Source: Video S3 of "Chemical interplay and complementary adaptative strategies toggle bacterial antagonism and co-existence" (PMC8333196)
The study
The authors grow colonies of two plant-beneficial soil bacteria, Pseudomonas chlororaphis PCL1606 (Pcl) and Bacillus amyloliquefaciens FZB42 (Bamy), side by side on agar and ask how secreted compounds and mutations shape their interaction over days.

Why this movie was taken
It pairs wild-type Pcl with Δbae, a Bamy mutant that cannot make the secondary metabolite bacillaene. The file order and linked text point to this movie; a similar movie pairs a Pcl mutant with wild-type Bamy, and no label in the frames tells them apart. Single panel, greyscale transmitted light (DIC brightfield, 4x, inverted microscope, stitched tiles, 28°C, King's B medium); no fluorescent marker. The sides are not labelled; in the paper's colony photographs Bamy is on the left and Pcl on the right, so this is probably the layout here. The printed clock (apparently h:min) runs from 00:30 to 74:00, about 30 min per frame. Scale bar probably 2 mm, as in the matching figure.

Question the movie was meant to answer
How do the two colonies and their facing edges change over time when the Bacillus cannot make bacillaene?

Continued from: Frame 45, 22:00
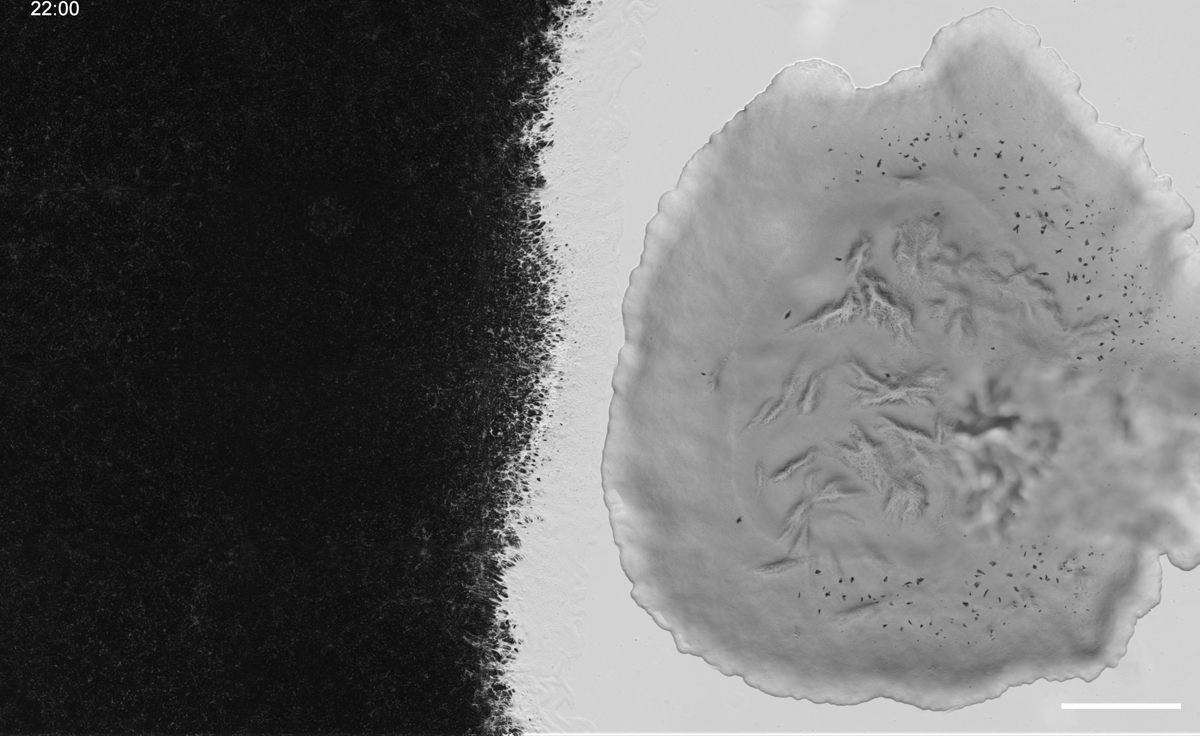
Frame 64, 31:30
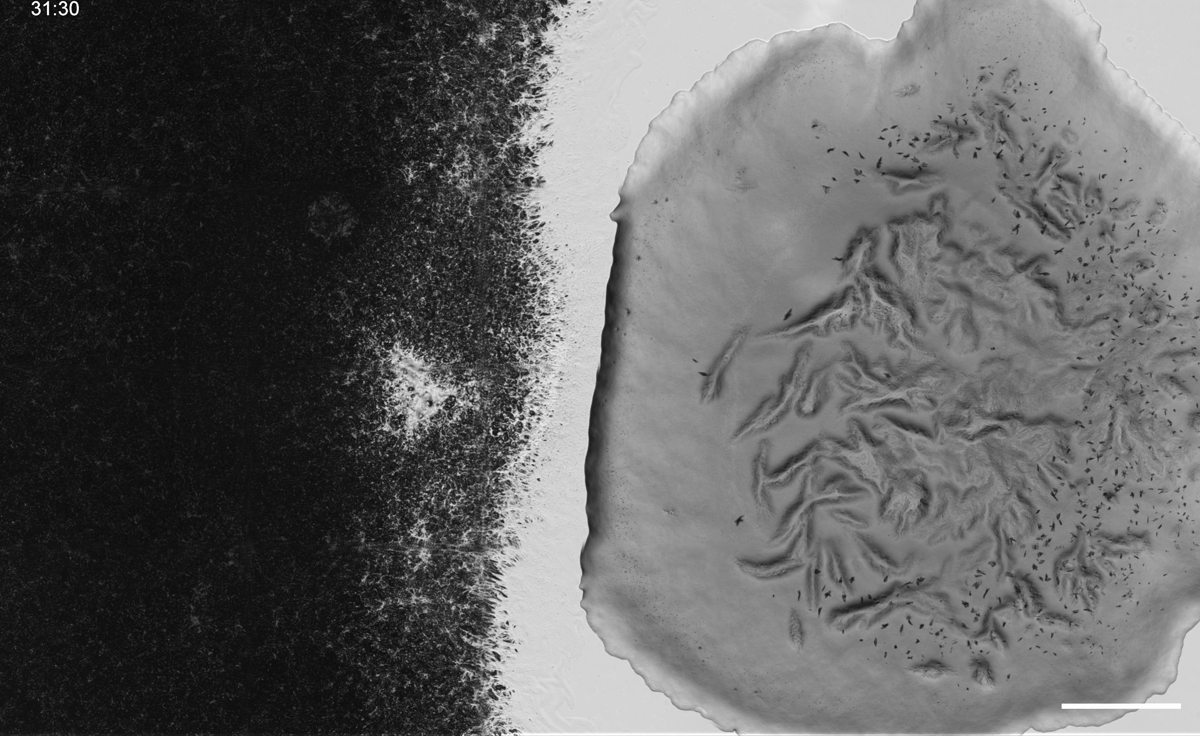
The probable Δbae *Bacillus* is now losing biomass in its opaque zone as a broad front that sweeps inward from the whole facing border. On average the front moves about 1.7 mm in the interval, roughly 0.2 mm/h, turning solid growth behind it into a loose, partly transparent network. Loss is deepest at one place: a nearly bare clearing opens about 2 mm behind the border from about 23:30 and widens to 1 mm or more. The outer border hardly moves, and its clumps persist. Onset therefore follows distance from *Pseudomonas*, as a diffusing antimicrobial would predict, while the amount lost varies locally; survivors may be spores or tolerant cells. *Streptomyces* is known to lyse *B. subtilis* colonies progressively from a distance in a similar way (PMC4672918), but dispersal or starvation-induced autolysis could contribute here.

The probable *Pseudomonas* slows where it is closest, gaining 0.2 to 0.3 mm against about 0.5 mm or more toward the ends of its front. From about 26:00 this slow edge darkens and straightens, and the change spreads along the front. Cells are probably piling into a steep bank that deflects light, held back by *Bacillus* products, remnants or depleted agar. Roughly 1 mm still separates it from the opaque *Bacillus*. Wrinkles spread into younger growth, consistent with a stiffening matrix.

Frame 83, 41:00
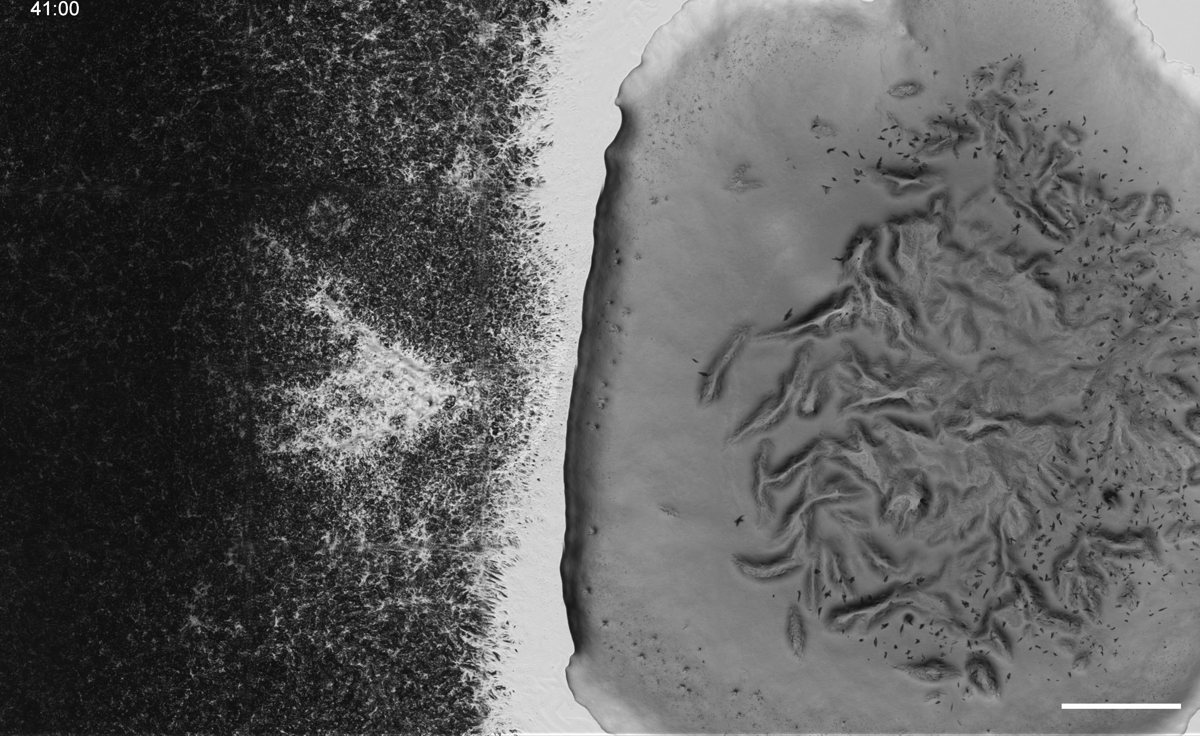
The probable Δbae *Bacillus* is losing biomass ever deeper inside its colony, as the thinning front keeps moving away from *Pseudomonas* along its whole length. It covers another 1.8 mm or so at about the same 0.2 mm/h, leaving a coarse network behind it. The near-bare clearing widens from about 1 mm to roughly 3 mm, almost entirely inward with the front, and an arm grows up from it, while the ragged border and the clearing's near side hardly move. Steady travel over millimetres fits an antimicrobial or a signal for autolysis spreading inward and sparing tolerant cells or spores. In a companion movie, probably of both wild types, a similar front travels at a similar speed, so the loss probably does not require missing bacillaene. Transmitted light cannot separate lysis from dispersal.

The probable *Pseudomonas* gains about 0.3 to 0.4 mm along its steep facing edge, so the front is restrained but creeping. Its ends advance about 1 mm or more, and the dark bank broadens and spreads along them as they near *Bacillus*, linking the bank to the neighbour's influence. Existing folds deepen, suggesting continued growth in a cohesive sheet. A gap of roughly 0.5 mm remains at its narrowest, so the inward loss still needs no contact between the main colonies.

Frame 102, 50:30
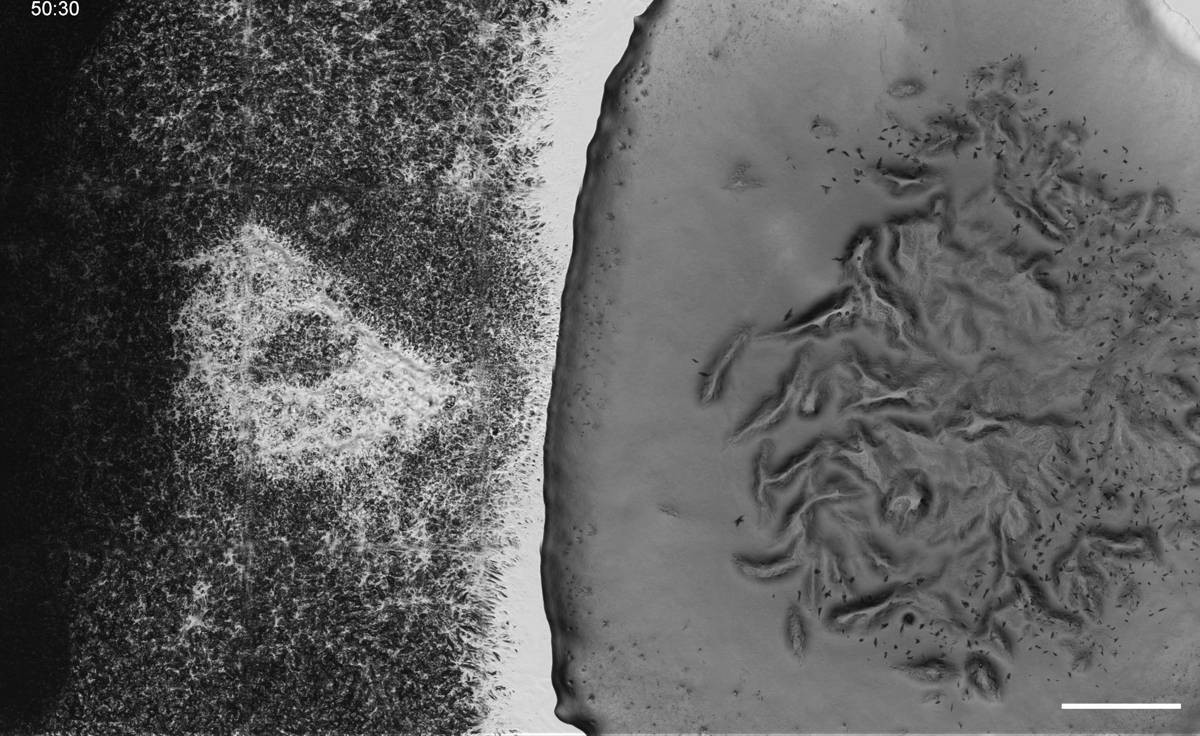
The probable Δbae *Bacillus* keeps losing biomass behind the same inward-moving front, which covers another 2 mm or so, at about 0.2 mm/h or slightly faster. How completely growth disappears behind it is uneven. The clearing's arm curls around by about 46:00, leaving an island of denser growth nearly 2 mm wide inside; the island sits where one of the earliest dense patches formed at 05:00, so older or thicker founder growth may resist, through spores or matrix. The clearing grows from roughly 3 to 4.5 mm across, mostly before 46:00, and then nearly stalls, while growth around it becomes only a fine network. From about 48:00 a smooth border to the still-dark far interior begins to show near its upper and lower parts. A diffusing antimicrobial fits the ordered onset and local tolerance the patchiness; autolysis or dispersal remains possible.

The probable *Pseudomonas* creeps another 0.3 to 0.5 mm along its facing edge. The dark, steep bank now takes over both ends of the front, replacing their thin pale rims. Its older folds barely change, so central growth has probably slowed. The narrowest gap is only about 0.2 to 0.3 mm, and outlying *Bacillus* clumps may be close to contact.

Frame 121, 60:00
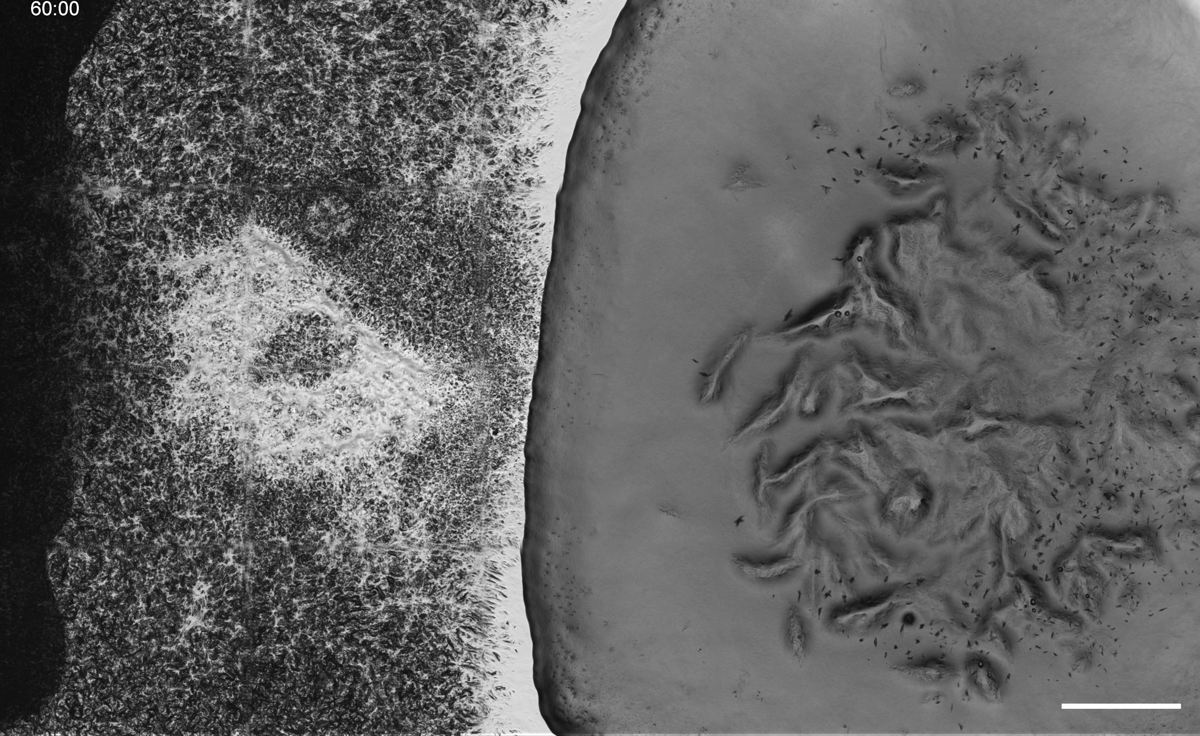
The probable Δbae *Bacillus* keeps thinning inward until the front meets a sharp limit. The front covers its last 1.3 mm or so, loosening opaque growth into a network, and halts at a smooth, scalloped border around the still-dark far interior. That border, which already showed at its ends, is exposed along most of its length by 60:00 and barely moves, so it looks more like an existing boundary uncovered than a new growth front. Cells behind it may be thicker, richer in matrix, sporulated or otherwise tolerant; a diffusing antimicrobial or autolysis could both stop there. The clearing itself gains only about 0.3 mm, away from *Pseudomonas*, and its island persists.

The probable *Pseudomonas* creeps forward steadily, about 0.3 mm along the whole facing edge, against roughly 0.5 mm at the visible corner of its far side, so restraint persists. At the narrowest point it appears to reach the outermost *Bacillus* clumps, although this magnification cannot prove contact. Those clumps neither vanish nor repel it visibly. Its folds barely change, so the older biofilm remains mechanically settled while its edge grows.

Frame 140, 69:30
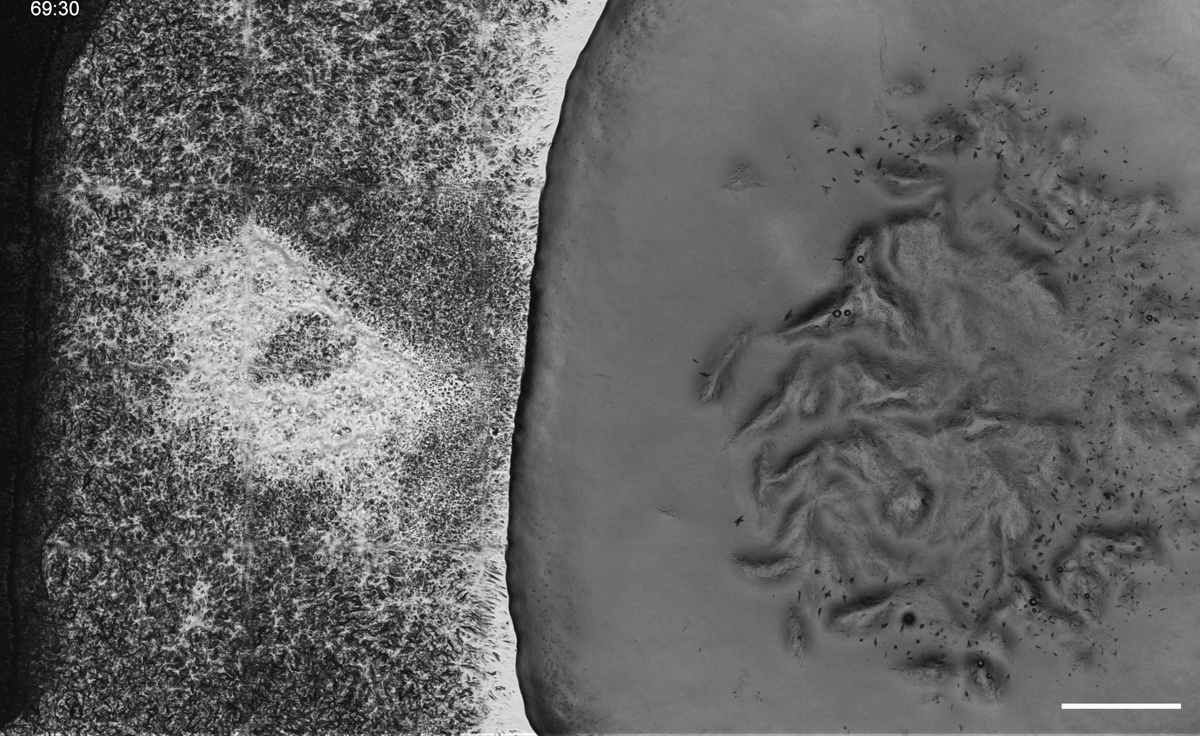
The probable Δbae *Bacillus* is losing density even in its far-interior refuge, so the scalloped border was not a fixed limit. Opaque growth behind it begins to thin at about 63:00 and then pales steadily, pushing the dark zone back roughly 0.3 to 0.7 mm and leaving a paler strip with a softer outline. That strip is probably lysing or dispersing; starvation-driven autolysis is as plausible as an antimicrobial this far from the neighbour. The clearing and its island scarcely change, as if only tolerant cells, spores or matrix remain there.

The probable *Pseudomonas* advances another 0.2 to 0.3 mm, slightly less in the middle than toward the ends. Around the middle it moves onto ground held by outermost *Bacillus* clumps, closing the gap there; clumps just ahead stay put, so it probably overgrows rather than pushes them, though meeting them may slow it a little. Gaps persist toward both ends. Its bank narrows and bumps behind it fade, suggesting that piled-up cells are being smoothed by spreading or fluid matrix, while old folds soften slightly.

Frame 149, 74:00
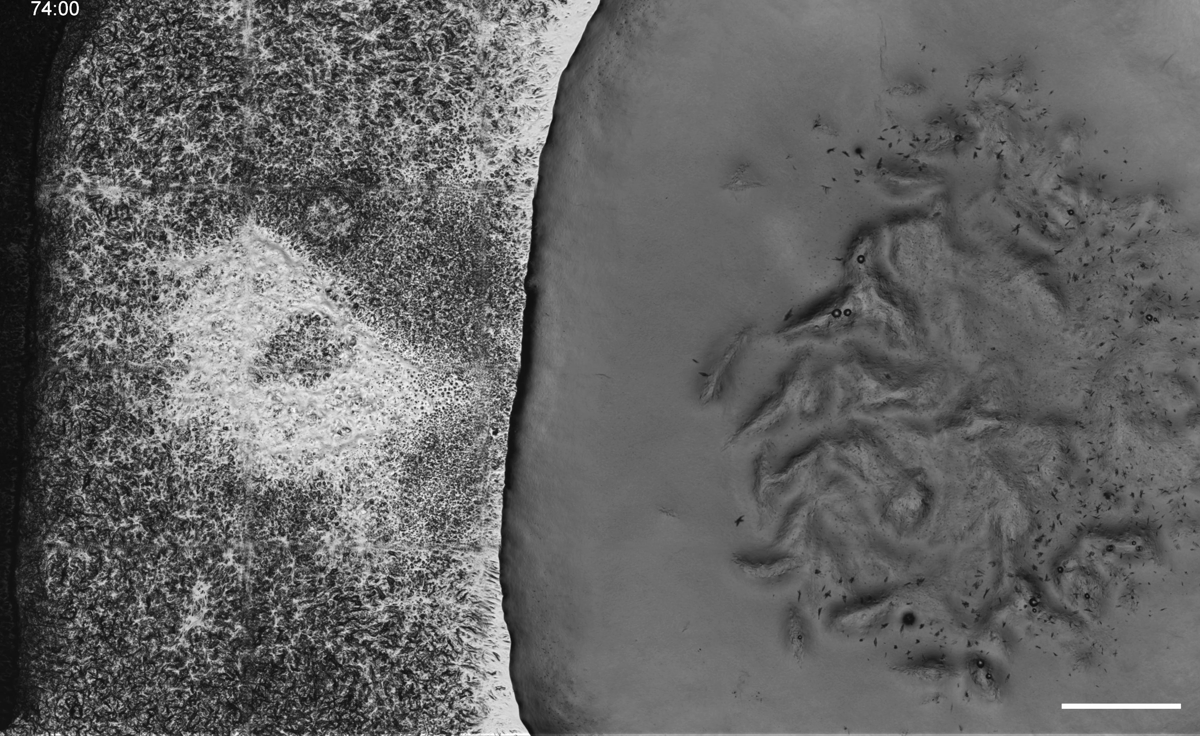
The probable *Pseudomonas* is slowly overgrowing a neighbour that no longer pushes back. Its facing edge gains only about 0.1 mm in 4.5 h, at 0.015 to 0.03 mm/h and slowest in the middle, and moves over more outermost Δbae *Bacillus* clumps. From about 71:30 a small kink forms where its bank meets the denser clumps, perhaps a local obstacle; the front slows slightly but does not stall. The bumps behind it keep smoothing, while the old folds stay settled.

The probable *Bacillus* still thins in its far interior, where the paler strip lightens and the dark zone withdraws by perhaps 0.1 to 0.3 mm. Its clearing, island and surviving clumps hardly change, consistent with spores, tolerant cells or inert matrix, though viability cannot be seen.

Overall, *Bacillus* was arrested, lost its rim and then, as a front moving steadily inward, much of its interior before contact, and was finally overgrown. That fits a diffusing *Pseudomonas* antimicrobial, with autolysis possible. A companion movie, probably of both wild types, shows similar arrest and inward loss but a *Pseudomonas* front that stalls with the gap open, so missing bacillaene may matter more for holding *Pseudomonas* off than for surviving it.

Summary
Two bacterial populations compete on shared agar through growth, spreading and probably diffusing compounds. Identities are inferred from layout, and distances assume a 2 mm bar. The probable Δbae *Bacillus* filled its spot by about 4:30, turned opaque and multilayered by 6:00, then spread fast on its free sides, up to about 1 mm/h. Its facing edge nearly stopped by 8:30, with the gap still over 1 mm. That rim faded between about 9:30 and 20:00, nearest *Pseudomonas* first. From about 15:00 a thinning front entered the opaque zone and moved inward along its whole length at about 0.2 mm/h, halting near 60:00 at a scalloped border behind which growth later thinned too. Behind the front, loss was patchy: one near-bare clearing around a denser island, a network elsewhere.

The probable *Pseudomonas* spread more slowly as a smooth layer. It wrinkled from about 15:30, suggesting a matrix-bound sheet, and from about 26:00 built a steep facing bank. It crept across the gap at about 0.03 to 0.04 mm/h, apparently reached outlying *Bacillus* clumps near 60:00 and overgrew them, slowing slightly.

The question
Answer: partly. Without bacillaene, *Bacillus* stops advancing (by 8:30), loses its facing rim before contact (9:30 to 20:00), thins inward (15:00 to 74:00) and is overgrown from about 60:00. *Pseudomonas* slows near it but never retreats, and ends about 1.6 mm inside ground the rim had occupied. Loss at a distance, ordered by distance, favours a diffusing antimicrobial.

The movie itself has no control. In a companion movie, probably of both wild types, *Bacillus* also arrests, loses its rim and thins inward at about 0.2 mm/h, so these probably do not require missing bacillaene. There, however, the central *Pseudomonas* front stops by about 40 h and holds to 136 h with a gap still open, whereas here it creeps on until it overgrows. Bacillaene may therefore mainly hold *Pseudomonas* back. In another, probably with a non-antagonistic *Pseudomonas* mutant, *Bacillus* meets its neighbour by about 9 h and shows no such inward front, which argues against crowding or starvation alone. Strains in these single, unlabelled movies are inferred, starting distances differ, and lysis cannot be told from dispersal.

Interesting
1. The thinning front keeps a nearly constant speed, about 0.2 mm/h over 6 to 7 mm (22:00 to 55:00), instead of slowing as simple diffusion from a fixed source would. Cells might relay the damage, or the dose or starvation might rise with time. The pattern is clear; the mechanism is a guess. Live/dead stain, autolysin mutants and cell-free *Pseudomonas* extract would test it. *Streptomyces* lyses *B. subtilis* colonies progressively at a distance (PMC4672918).

2. Loss is patchy: the island inside the clearing sits where a dense patch formed at 05:00, and in the probable wild-type pair an early dense clump also outlasts its surroundings. Older, denser growth may be sporulated or matrix-rich; contact with this *Pseudomonas* raises *B. subtilis* sporulation (PMC6478825). I am moderately sure of the overlap, not of the cause. Spore and matrix reporters and heat-resistant counts would test it.

3. The surviving border lies within about 0.5 mm of where opaque growth stood at 12:30, well outside the original spot toward its ends. Only growth that was already multilayered left lasting remains, so thickness at arrest may decide what survives. Position is fairly certain. Delaying the *Pseudomonas* inoculation should shift the border.

4. *Pseudomonas* wrinkles in its original spot and on its far side, but roughly 3 mm of facing growth stays smooth behind the bank (50:30, 74:00). *Bacillus* products or depleted agar might limit matrix there, or that growth may simply be younger or thinner. I am moderately sure of the asymmetry. Matrix reporters and a solitary colony would test it.

